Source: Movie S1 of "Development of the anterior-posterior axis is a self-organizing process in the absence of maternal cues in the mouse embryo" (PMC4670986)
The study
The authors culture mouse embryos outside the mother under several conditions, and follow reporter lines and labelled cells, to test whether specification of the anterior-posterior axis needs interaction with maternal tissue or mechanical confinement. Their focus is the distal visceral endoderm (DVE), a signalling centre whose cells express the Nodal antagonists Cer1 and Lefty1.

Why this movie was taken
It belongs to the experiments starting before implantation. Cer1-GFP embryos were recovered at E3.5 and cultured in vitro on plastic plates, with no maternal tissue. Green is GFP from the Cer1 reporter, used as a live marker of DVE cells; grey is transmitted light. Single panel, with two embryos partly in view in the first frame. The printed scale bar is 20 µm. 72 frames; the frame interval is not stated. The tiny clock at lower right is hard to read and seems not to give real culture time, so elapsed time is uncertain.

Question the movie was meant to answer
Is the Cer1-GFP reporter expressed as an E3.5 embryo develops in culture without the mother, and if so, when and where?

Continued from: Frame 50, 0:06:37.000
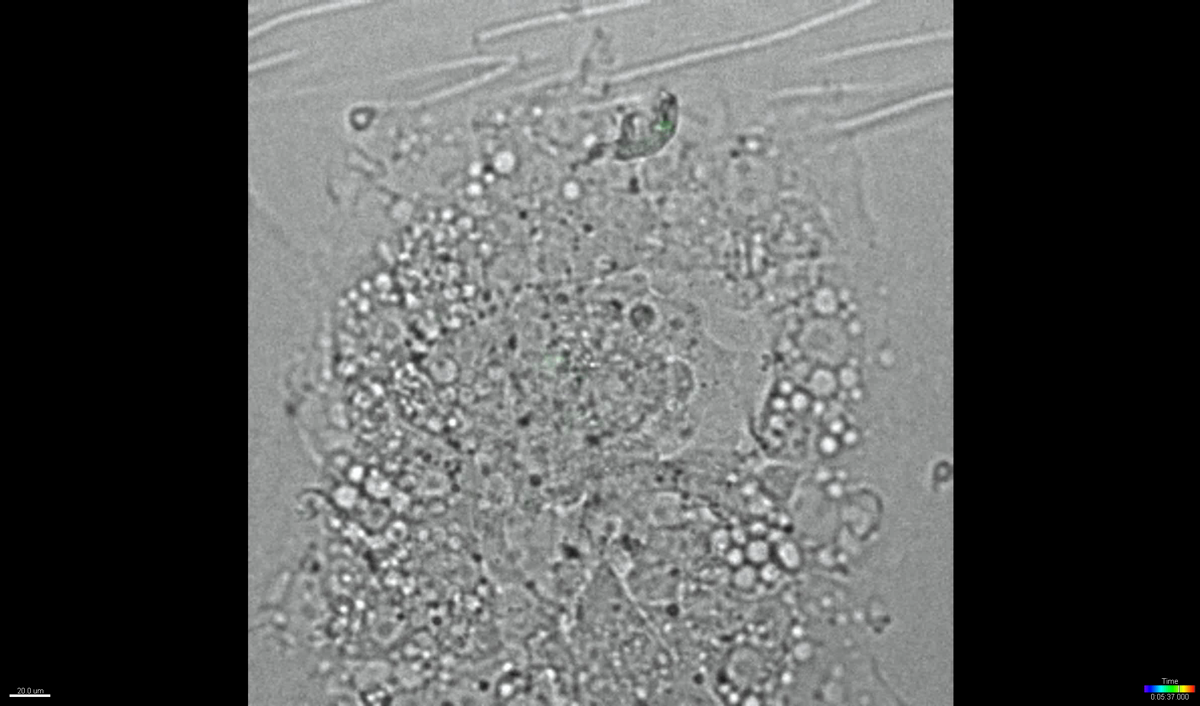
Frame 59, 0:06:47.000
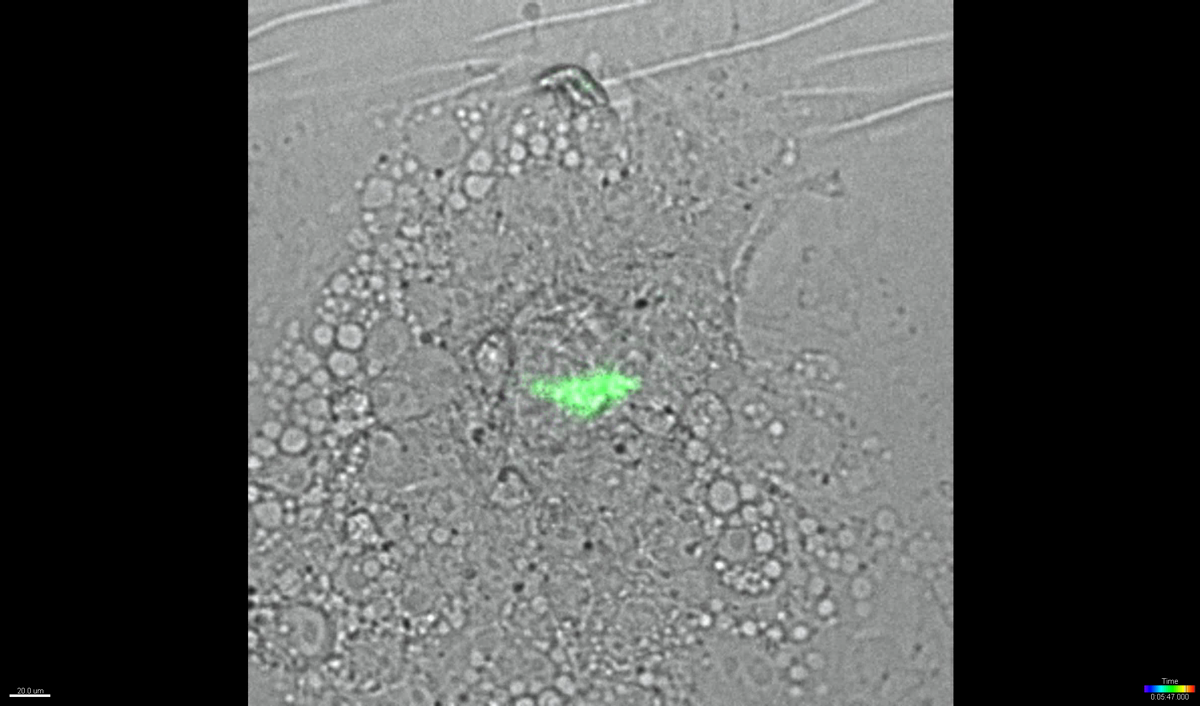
Cells at one edge of the central, inner cell mass-derived tissue now switch on Cer1-GFP strongly, giving the first DVE-like cluster, without maternal tissue. A faint patch becomes a compact group about 25 µm across, then two adjoining groups, which brighten sharply and merge into a continuous wedge roughly 60 µm long. Recruitment of neighbouring cells, reporter accumulation and cell rearrangement could all contribute; focus may exaggerate the sharp brightening. The stray body stays dim, so autofluorescence or gain cannot readily explain this, and the earlier weak specks were probably the onset of expression.

Beside the cluster, the mass gains an arched, layered border, consistent with epiblast organising under visceral endoderm. Cer1-GFP on only one side suggests local patterning, probably through Nodal signalling, but layer identity and axis orientation are unproven.

The pale zone shrinks to a bright-edged crescent and disappears, as a gap or fluid pocket would when cells close over it. Trophoblast with globules then clears from the margin on that side, leaving a smooth area behind a concave edge, so the sheet has locally retracted or become very thin.

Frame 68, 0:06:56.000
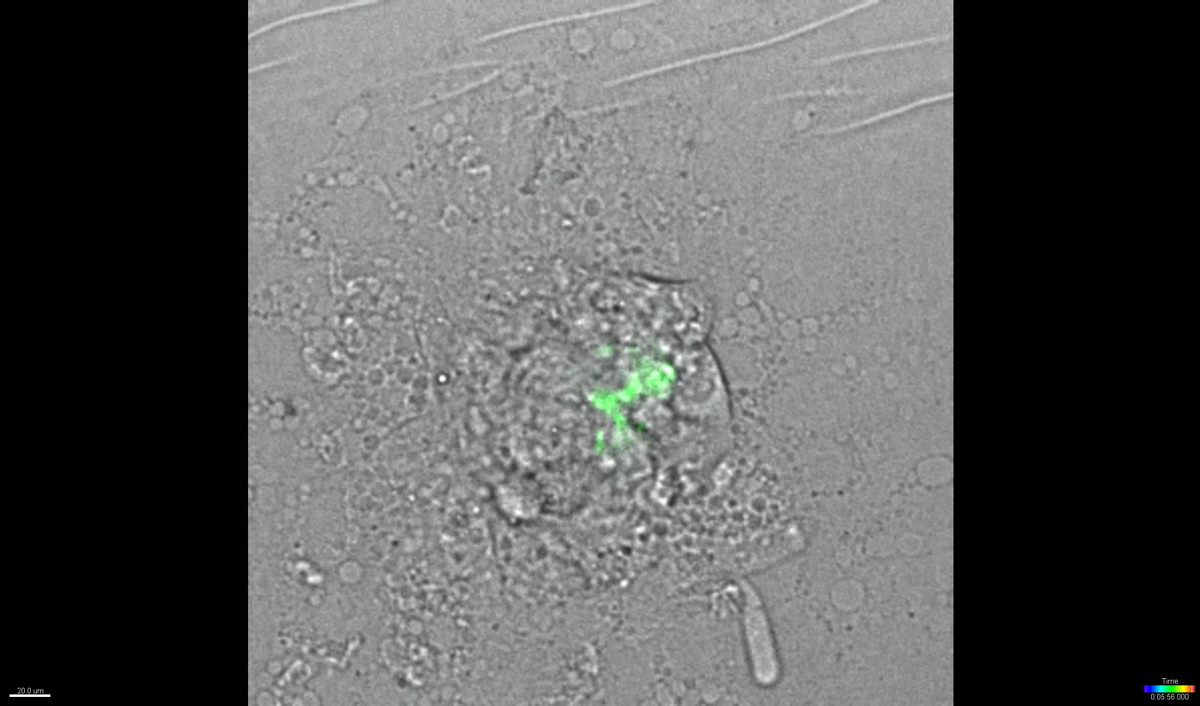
The Cer1-GFP cells are rearranging: the continuous wedge shifts about 20 µm toward one margin of the central mass, mostly early, then stays near there. It narrows at the middle and pulls into two compact groups, which later become thinner, branched and partly rejoined. DVE cells migrate collectively in the embryo, so active movement is plausible, but folding or rotation of the growing mass could also carry and divide them. The early displacement follows no proven axis. Total signal first rises by nearly 40% as the wedge starts to pull apart, then falls to below its starting level, and the final signal is patchier with less bright area; cell dispersal, declining expression or tissue thickening could explain this.

The inner cell mass derivatives rise into a larger, crowded mound. A thin-walled, blister-like vesicle swells beside the GFP cells, and a taut membrane then bounds that side, probably visceral endoderm or trophoblast stretched over fluid.

The trophoblast loses most of its refractile globules while scratches on the plate remain visible, so focus alone may not explain the loss; cells may be flattening or consuming lipid. An elongated body beyond the mound could be a migrating cell or debris.

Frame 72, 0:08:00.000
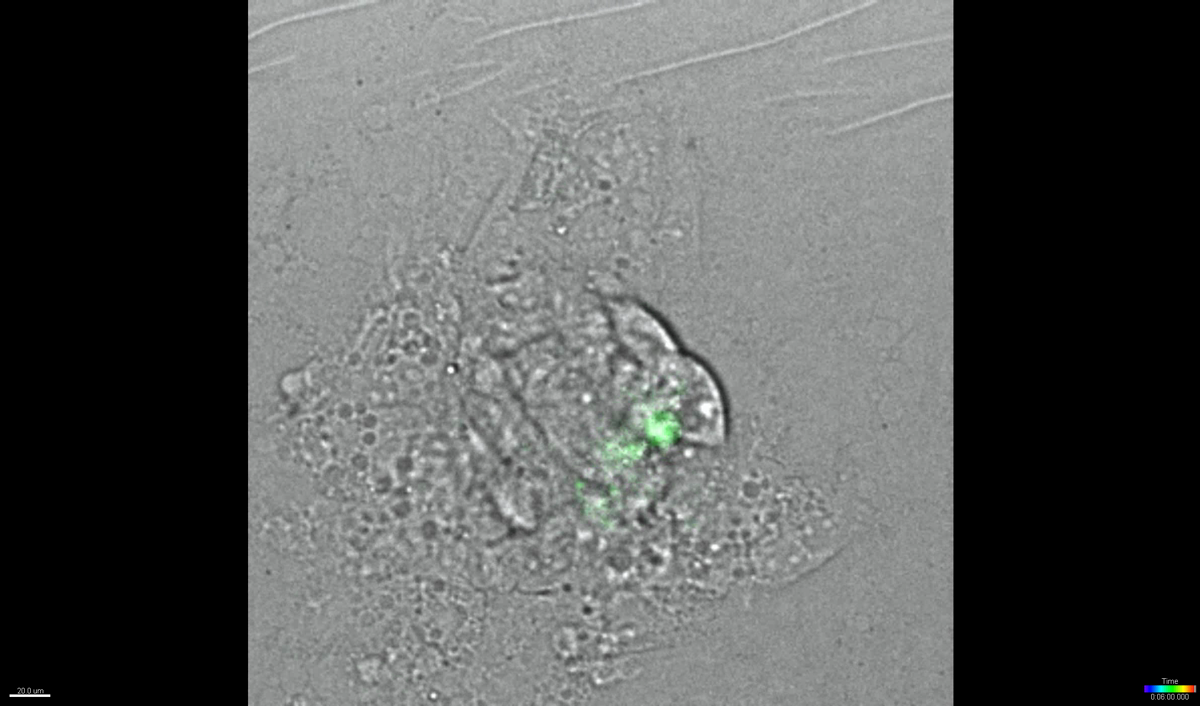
The Cer1-GFP group loosens instead of moving as one sheet. Its branched band stretches along the mound and breaks into three or four groups. One group beside the fluid-filled vesicle then becomes compact and most prominent, while the others dim into a trailing patchy chain. Total signal falls by about a third, so reporter expression may be declining, or cells may be moving out of focus as the mound thickens. Cells probably separate and regroup, but the mound's folding and changing focal plane could also do this. The signal lies about 25 µm from its earlier position, with no traceable cells or proven embryonic axis, so it does not establish DVE migration.

The vesicle's taut membrane extends into two adjoining domes, probably epithelium stretched by fluid, while long curved borders in the mound suggest layered tissue. Dark vacuoles remain abundant in nearby trophoblast, so its earlier globule loss was only regional or partly focal. The elongated body narrows at its neck and vanishes, probably by detaching.

By the end, Cer1-GFP remains regional, showing that strong expression can arise without maternal tissue; a complete, correctly patterned axis is not shown.

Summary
A blastocyst cultured without its mother keeps its shape by trophectoderm pumping fluid behind tight junctions, then attaches while its inner cell mass reorganises. Clock times here are those printed in the frames and give order, not reliable culture time; the clock jumps from 0:00:36 to 0:05:22 where the recording was interrupted. At 0:00:00–0:00:03, one embryo carried strengthening Cer1-GFP patches in its inner cell mass, then drifted away. The other repeatedly collapsed and refilled (about 0:00:05–0:00:33). A broad Cer1-GFP-channel signal filled its interior, sparing the outer trophectoderm wall; it fell with most collapses and returned on refilling, dimmed by half at 0:00:31 and was nearly gone by 0:00:33. By 0:05:26 its trophectoderm was spreading over the plate as trophoblast, while the inner cell mass bulged into the shrinking cavity. Faint signal returned from about 0:05:33, and by 0:05:47 a compact Cer1-GFP wedge, about 60 µm long, lit one edge of the central mass, probably in visceral endoderm. The group then shifted, split and regrouped beside a fluid-filled vesicle, losing brightness through 0:06:00. Active migration and passive carriage by the folding mass could not be separated.

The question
The movie answers this partly. It clearly shows that strong, regional Cer1-GFP can arise without maternal tissue: the signal is faint from about 0:05:33, becomes a compact cluster by 0:05:47, and persists on one side of the inner cell mass-derived tissue through 0:06:00. It is absent or undetectable from just after 0:00:33 to 0:05:26. Earlier signals, in scattered patches (0:00:02) and across the interior (0:00:21), suggest an earlier phase of expression, but fluorescent fluid, autofluorescence, focus or detection could contribute. In the study's companion movie of another Cer1-GFP blastocyst, no broad interior signal precedes the late regional one, which later lies along the edge of an egg cylinder. That supports the late phase and leaves the early one doubtful. Real culture age is not readable. Without layer markers, tracked cells or a visible axis, the late cluster is DVE-like, but DVE identity and correct anterior-posterior patterning are not shown. One embryo cannot show how often this happens.

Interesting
First, Cer1-GFP may come in two phases, an early broad one and a late regional one, perhaps primitive endoderm and then DVE. I am confident of the late phase and unsure of the early one, which rises and falls with cavity size. Confocal imaging with GATA6 or SOX17 staining, non-transgenic controls and *Cer1* RNA detection would test this.

Second, the blastocyst collapsed repeatedly, by up to about half its volume, but still grew out, so its epithelium probably reseals well and collapse need not block later development. The collapses are clear; their cause is not. Cavity dye leakage and live myosin imaging could separate junction leaks from contraction, while myosin or Na⁺/K⁺-ATPase inhibitors would test contraction and refilling.

Third, the late Cer1-GFP group sits beside a vesicle that swells after the cluster forms. Fluid pressure or stretched epithelium might shape the group, or the two may simply be neighbours. This is speculative. Puncturing the vesicle while tracking nuclei in 3D would test it, and would help separate migration from tissue folding.

